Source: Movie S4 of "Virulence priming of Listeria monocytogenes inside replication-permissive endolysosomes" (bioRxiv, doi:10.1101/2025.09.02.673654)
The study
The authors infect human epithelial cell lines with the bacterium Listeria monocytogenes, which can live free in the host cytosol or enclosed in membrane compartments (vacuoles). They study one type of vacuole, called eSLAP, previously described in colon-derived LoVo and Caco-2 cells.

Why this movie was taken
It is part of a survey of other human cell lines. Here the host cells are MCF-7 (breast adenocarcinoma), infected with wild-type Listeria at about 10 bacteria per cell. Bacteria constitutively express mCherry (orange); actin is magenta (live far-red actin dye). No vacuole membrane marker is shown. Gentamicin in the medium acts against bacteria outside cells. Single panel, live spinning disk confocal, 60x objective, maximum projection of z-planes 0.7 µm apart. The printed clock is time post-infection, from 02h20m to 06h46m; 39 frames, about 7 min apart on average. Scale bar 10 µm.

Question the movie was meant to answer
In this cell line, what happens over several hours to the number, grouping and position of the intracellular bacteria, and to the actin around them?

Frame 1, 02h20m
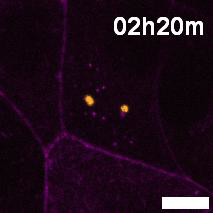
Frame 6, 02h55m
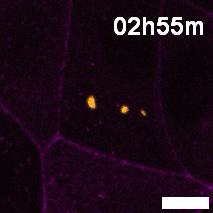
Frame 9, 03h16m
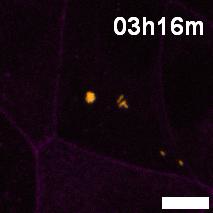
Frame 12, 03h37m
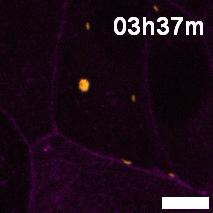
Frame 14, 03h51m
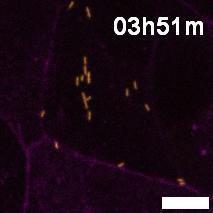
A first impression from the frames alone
Listeria multiply in a compact, actin-free body in a breast line, then open abruptly into about ten rods. Seen: a tight mCherry body grows by about 40 to 55% in projected area from 2h20m to 3h37m with no lasting actin. It then becomes roughly ten rods within one 7 min interval and spreads over about 14 µm by 3h51m. The background describes eSLAPs from colon-derived cells. Inference: breast epithelial cells also host a growth-permissive vacuole that ends in sudden release, so this niche may not be colon-specific. No membrane marker is shown, so tightly packed cytosolic bacteria without ActA recruitment remain possible.

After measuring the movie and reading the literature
Listeria grow in, then burst from, a vacuole
In one breast cancer cell, a tight ball of Listeria grows for over an hour without visible actin and falls apart into separate rods within seven minutes, which the source paper already reports as a bacteria-filled vacuole in this and other cell lines.

The membrane around this particular body was never imaged, so the vacuole is inferred here from staining of other MCF-7 cells and from LoVo movies. Listeria usually leaves its entry vacuole quickly. A minority stay in a vacuole called an eSLAP, multiply there and escape later. The question is whether a compact body in this breast-derived cell behaves that way, and whether that is news.

The observation is correct for 1 of the 2 bodies in the movie. Between 02h20m and 03h37m the larger grew from 3.5 to 5.3 µm², 50 to 68% depending on threshold, and its signal rose 46%. The rise was uneven and the red channel saturates in places, so the doubling time is only bracketed at about 88 to 140 minutes. In the next 7 minute interval its outline broke (solidity 0.95 to 0.63) with local signal roughly kept, giving 8 to 17 rods by different estimates that spanned 13.4 µm by 03h51m. No strong actin coat was present, although a thin one would be missed. The smaller body did not grow measurably and came apart less cleanly.

Growth then opening was measured in 7 of 7 tracked bodies across five other movies: HCT 116, Huh-7, breast SK-BR-3 and two LoVo movies. These were chosen by the authors as examples, and one further LoVo body seen by eye did not persist. The negative lines have no movie.

In LoVo, galectin-8 outlines the body and torn membrane remains after opening. A cytosolic reporter stays off 2 of 2 bodies for over two hours. On one it appears about 2.5 minutes before the rods scatter, so leakage comes first and dispersal follows. This argues against loose cytosolic packing. Free rods do form brief loose groups, including in this movie, so shape alone would not settle it.

The inference of a growth-permissive vacuole outside the colon is therefore supported, and it is what the paper says. The Results name MCF7 and SK-BR-3. Fig S1B prints this movie at 02h20m, 03h37m and 03h44m with arrowheads, and Fig S1A shows LC3 and LAMP1. Growth followed by rupture was first described in LoVo and Caco-2 cells (PMC7580998). Nothing is left as new. A possible delay in actin after release is one cell with a faint signal, and Fig 6B shows many slow bacteria in LoVo too.

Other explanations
1) Tightly packed cytosolic bacteria without ActA (about 5%). For: no marker here; loose groups of apparently free rods do form briefly late in this movie (frames 35-37) and in S2 frame 13 and S14 frame 50, so grouping alone proves nothing. Against: those groups have resolvable rods and are short-lived, whereas this body is round, unresolved and grows for 77 min; MCF-7 LAMP1/LC3 staining; LoVo reporter result. 
2) Apparent growth from focus, saturation or joining rods (under 5% as the whole effect). For: uneven rise, 14% jump at frame 10, saturation. Against: four thresholds and disc signal agree in sign while actin background falls, and the unopened small body shows no such rise in the same frames. Joining of a few rods is not excluded. 
3) Missing or spliced frame (under 1%). Against: clock steps stay at 7 min and the scene is continuous. 
4) Late persistence vacuole, LisCV (under 1%): forms over days, after actin-based motility.

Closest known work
Nearest, opened: PMC7580998, which discovered eSLAPs. Same: enclosed Listeria multiply for hours, vacuole breaks, bacteria disperse into cytosol. Differs: LoVo and Caco-2, with a vacuole marker. What the breast line adds is already in the source preprint, so nothing is left as new. PMC5708623 (opened): LAMP1-positive vacuoles in hepatocyte and trophoblast lines, but after days of infection. Not opened, abstracts only: PMC5962784 review of vacuolar Listeria; PMC8746789 macrophage spacious vacuoles. Searches for breast cells gave no earlier report, limited to open titles and abstracts.

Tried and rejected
Growth as threshold artefact: rejected. Blue signal as an actin shell: no support. Splice: rejected. My earlier arguments that free rods do not pack, that growth is gradual, and that the LoVo reporter is absent until scattering: withdrawn after checks. Exact rod count: not obtainable, 8-17. Tracker values after opening are fragments and were not used.

